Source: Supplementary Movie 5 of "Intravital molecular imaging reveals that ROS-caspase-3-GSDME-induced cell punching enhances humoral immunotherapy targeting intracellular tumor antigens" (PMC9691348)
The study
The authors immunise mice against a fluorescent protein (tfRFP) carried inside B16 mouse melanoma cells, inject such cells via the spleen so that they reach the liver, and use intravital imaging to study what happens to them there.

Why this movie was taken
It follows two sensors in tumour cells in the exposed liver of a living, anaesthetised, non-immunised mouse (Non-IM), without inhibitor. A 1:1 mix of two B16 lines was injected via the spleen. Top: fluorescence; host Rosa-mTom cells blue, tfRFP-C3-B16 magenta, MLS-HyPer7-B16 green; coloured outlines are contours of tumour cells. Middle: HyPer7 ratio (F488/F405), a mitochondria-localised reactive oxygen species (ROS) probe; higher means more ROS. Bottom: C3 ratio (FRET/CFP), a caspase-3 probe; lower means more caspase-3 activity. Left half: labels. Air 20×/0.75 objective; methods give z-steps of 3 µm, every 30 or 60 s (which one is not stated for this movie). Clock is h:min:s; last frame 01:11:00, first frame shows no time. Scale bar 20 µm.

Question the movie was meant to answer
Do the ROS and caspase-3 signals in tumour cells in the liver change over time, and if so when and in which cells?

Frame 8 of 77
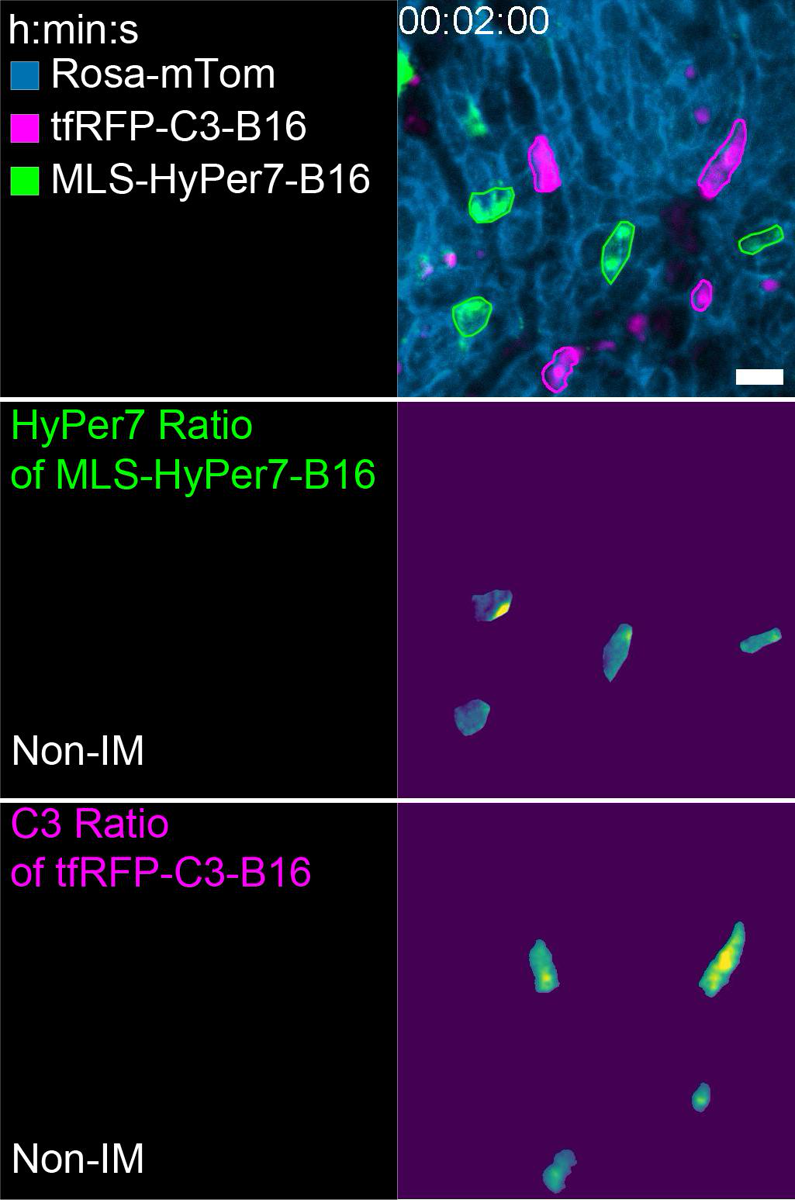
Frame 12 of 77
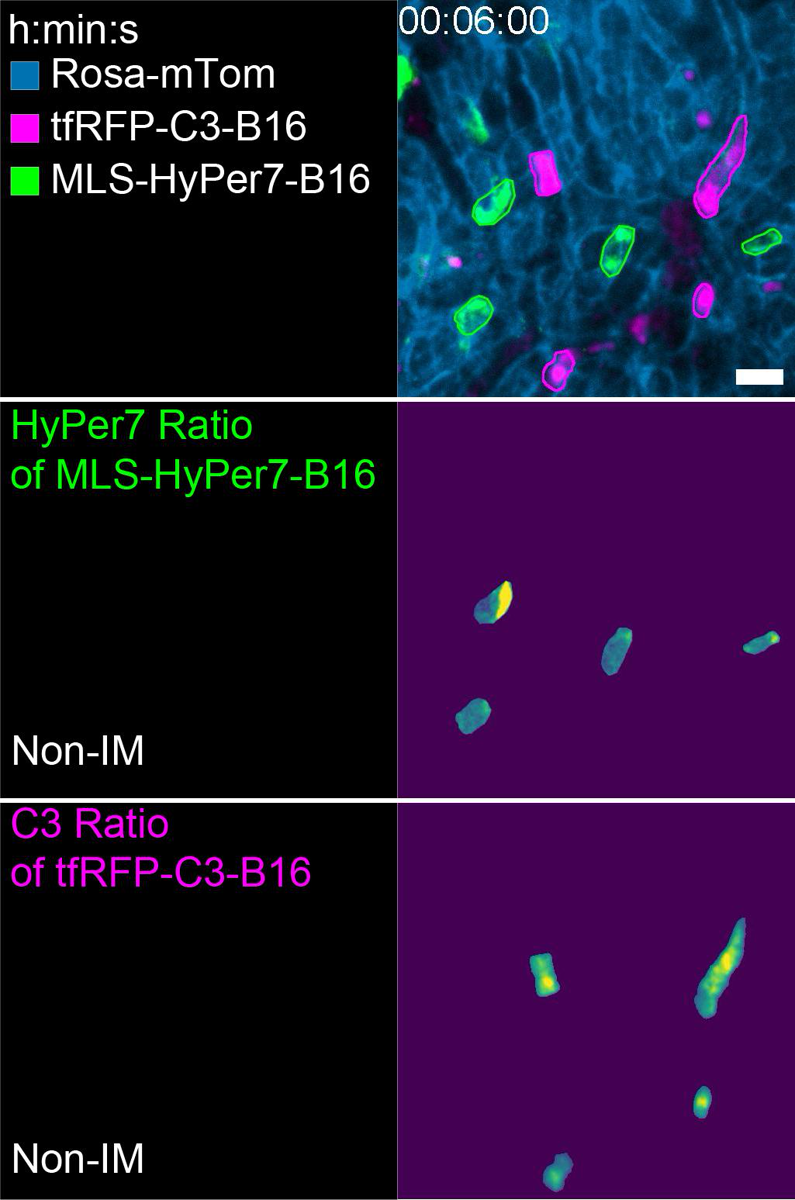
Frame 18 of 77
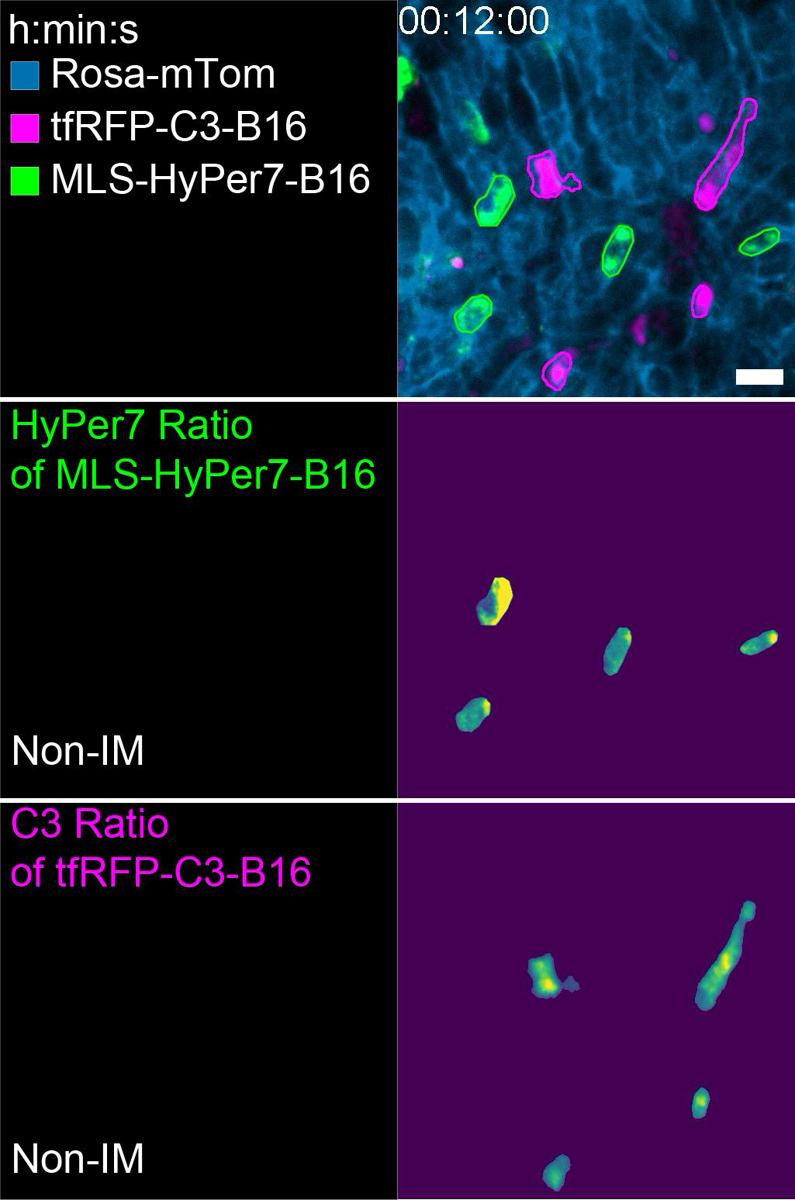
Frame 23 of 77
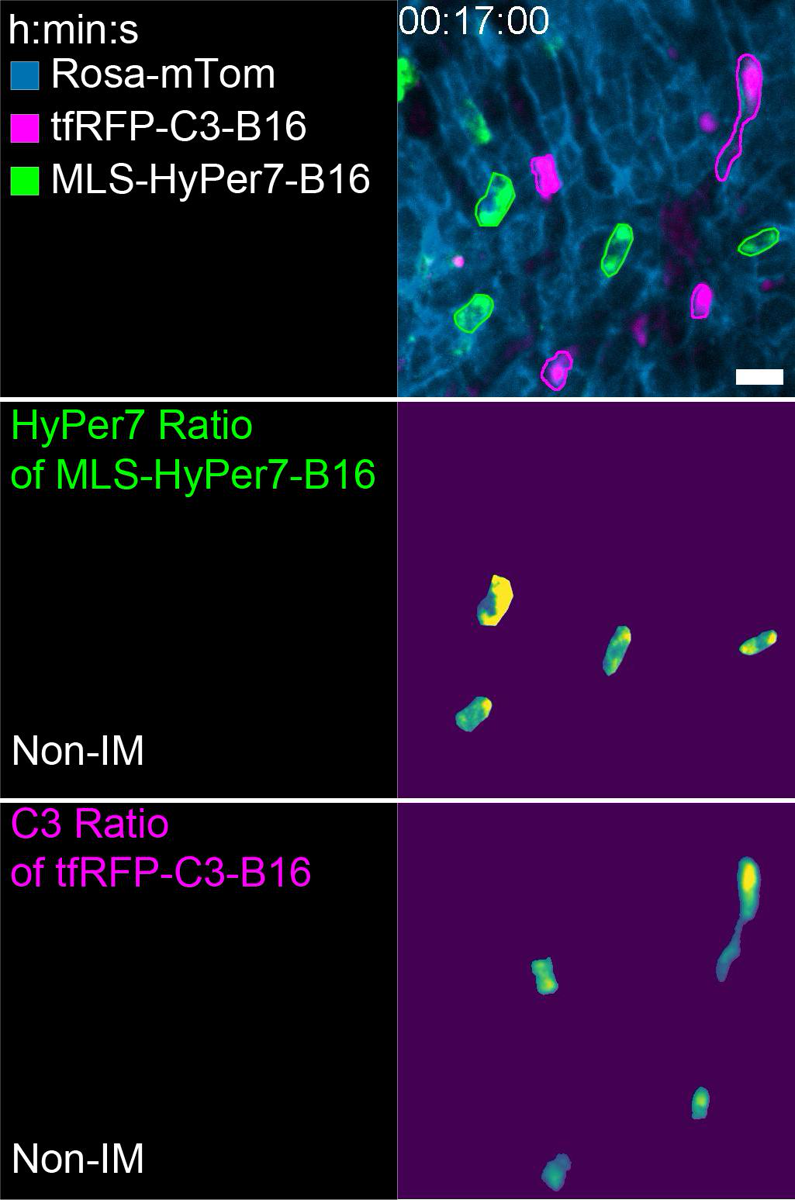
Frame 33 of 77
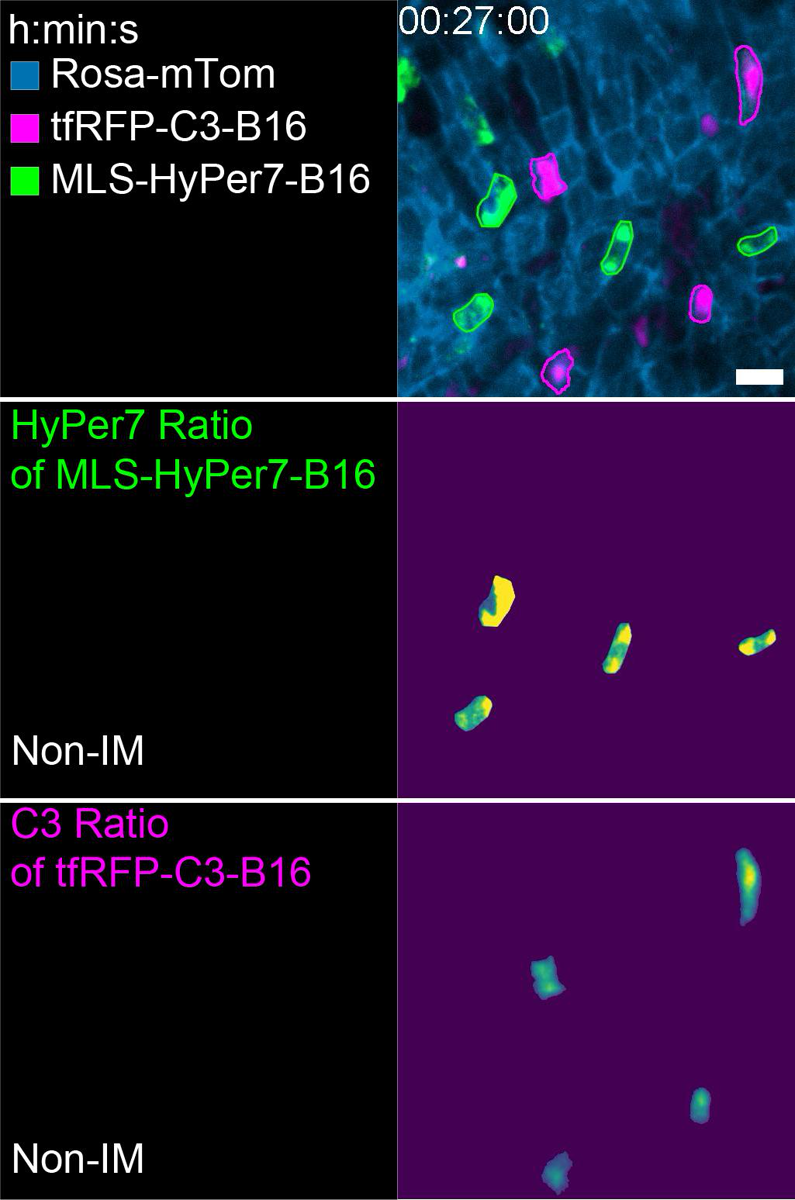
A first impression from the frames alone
A lodged tumour cell empties through a narrow neck in a few minutes and leaves a tail that fades. Seen: the cell forms a narrow neck and a knob by frame 18. Between frames 20 and 22 the bulk of its content shifts into the far end, and the gap-side part thins to a dim tail that is outlined to about frame 24 and largely gone by frame 27. The C3 high core moves with the bulk, and the cell then nearly stops. Known: tumour cells can be trapped in sinusoids. Inference: this resembles a cell passing a constriction in one rapid step after a long stall, driven by blood pressure or actomyosin contraction. The tail may be retracted, shed, or lost from the focal plane. Most other lodged cells stay put, so something specific to this cell or vessel let it pass.

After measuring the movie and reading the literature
A trapped tumour cell squeezes through a neck
In a living mouse liver, one melanoma cell stuck in a small vessel slowly pushed a bulb past a narrow spot, then most of its content moved through in about two minutes, leaving a thin tail that faded within about five minutes.

No test of cause could be run: there is no flow, depth, nuclear or inhibitor data. What is seen concerns one cell of the four outlined C3 cells in this movie, and no complete repeat was seen in five other movies, which I sampled and did not view frame by frame.

The event itself is real. The cell arrives from the membrane-poor gap within a frame (f7-f8) and lies wedged in a narrow channel. By f16 a bulb stands beyond a neck about 4 um wide, which stays at 40-43 um along the path until the fast step. The front advances 1.3-2.2 um per minute from f15 to f20, then 8.7 um in one minute and 4.8 in the next, and nearly stops. The share of cell area beyond the cut rises from 30% to 69% between f20 and f22.

A focus change is unlikely: host texture near the cell shifts by less than half a pixel, sharpness is flat and a neighbouring particle persists. Magenta lost from one side appears on the other with a near constant total in f20-f22, though drawn outlines and growing saturation weaken this test. A dark channel between two membrane lines lies ahead of the bulb and the head fills it.

The tail dims in place, from 38 at f22 to 9 at f26, and is gone at f27, while its gap-side end stays put. Draining or leaking fits better than reeling in; shedding is not excluded.

Slow entry then a jump suits a soft body pushed into a constriction, and the motion continues the arrival direction, so pressure is the simplest drive. Contraction remains open. Nuclear gating is attractive because the C3 core crosses only in the fast step, but the core may be thickness or background.

Against a simple story, this cell's C3 display falls before passage while the other three cells' do not. It then rebounds, so I read it as geometry, not caspase-3; afterwards all four fall. Dropping the tail from the contour shifts the mean by about a fifth.

Figure 4C pictures the necked cell at 20 min without comment, and the text says that most cells crossed the sinusoids. Entrapment and later flattening in liver were filmed in 2001; squeezing is studied on chips and in models. What is left as new is the time course of one passage.

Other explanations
1. Tilt or shift through the focal plane (0.06). For: no z-stack. Against: stable host texture and neighbouring particle; head gains as tail loses.
2. Actomyosin squeezing or intravascular crawling as the main drive (0.3). For: steady bulb growth over about 6 min, then a stop. Against: nothing specific; it would need an inhibitor or flow label, neither available.
3. Two cells in a row (0.04). For: the bright gap-side cap has lower C3 display, and red-C3 correlation is -0.45 (f12) but +0.85 (f22). Against: one continuous outline; near-constant red total in f20-f22.
4. Tail shed as a fragment instead of draining (0.3, tail only). For: it separates in the contour at f25 and the paper describes shear-formed particles. Against: it dims in place and no discrete piece is seen leaving.
5. Nucleus as the limiting body (0.3). For: the C3 core crosses only in the fast step. Against: no nuclear label; in the head C3 display follows brightness (r 0.7-0.85 in f22-f31), so the core may be thickness or background. Before passage that correlation was negative, which thickness alone does not explain.

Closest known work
Nearest opened: PMC2364062: intravital mouse liver; C26 cells mechanically entrapped at sinusoid entrances, some enter the sinusoid network, and they flatten 30-60 min after stopping. Same: arrest and deformation. Different: cell type; no minute-by-minute neck passage or tail in the passages read.
PMC9691348 (opened, source): pictures this cell and states that most cells crossed sinusoids; no kinetics.
PMC12402161 (opened): melanoma cells through 5 um chip constrictions deform cell and nucleus; notes difficulty of following single transits in vivo.
PMC10366299 (opened): model in which the nucleus limits deformation in a constricted channel.
PMC13419584: search listing only; neutrophils and cytoplasts in lung capillaries.
Left as new: the time course of one passage and its fading tail in liver. The classic intracapillary tumour-cell deformation papers were not returned by the search, so even this may be in print.

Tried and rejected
Drift, field focus loss and frame splice at f20-f22: rejected.
Passage as a trigger of caspase-3: not supported. Correction to my first version: over f9-f20 the wedged cell's interior C3 display falls from 216 to 156, while the other three outlined cells do not fall (168 to 180, 125 to 127, 163 to 177). That measurement favours an early change particular to this cell. But the value rebounds to 186 at f22 and 196 at f25, which cleavage of the probe would not do, so shape, thickness or contour is the likelier cause (inference). From f22 to f77 all four fall: 186 to 95, 178 to 112, 118 to 68, 172 to 80, so the mover is not distinct.
Contour effect: when the tail becomes its own component, the body's whole-mask mean goes from 123 (f24) to 146 (f25). Whether this cell was in the plotted mean is unknown.

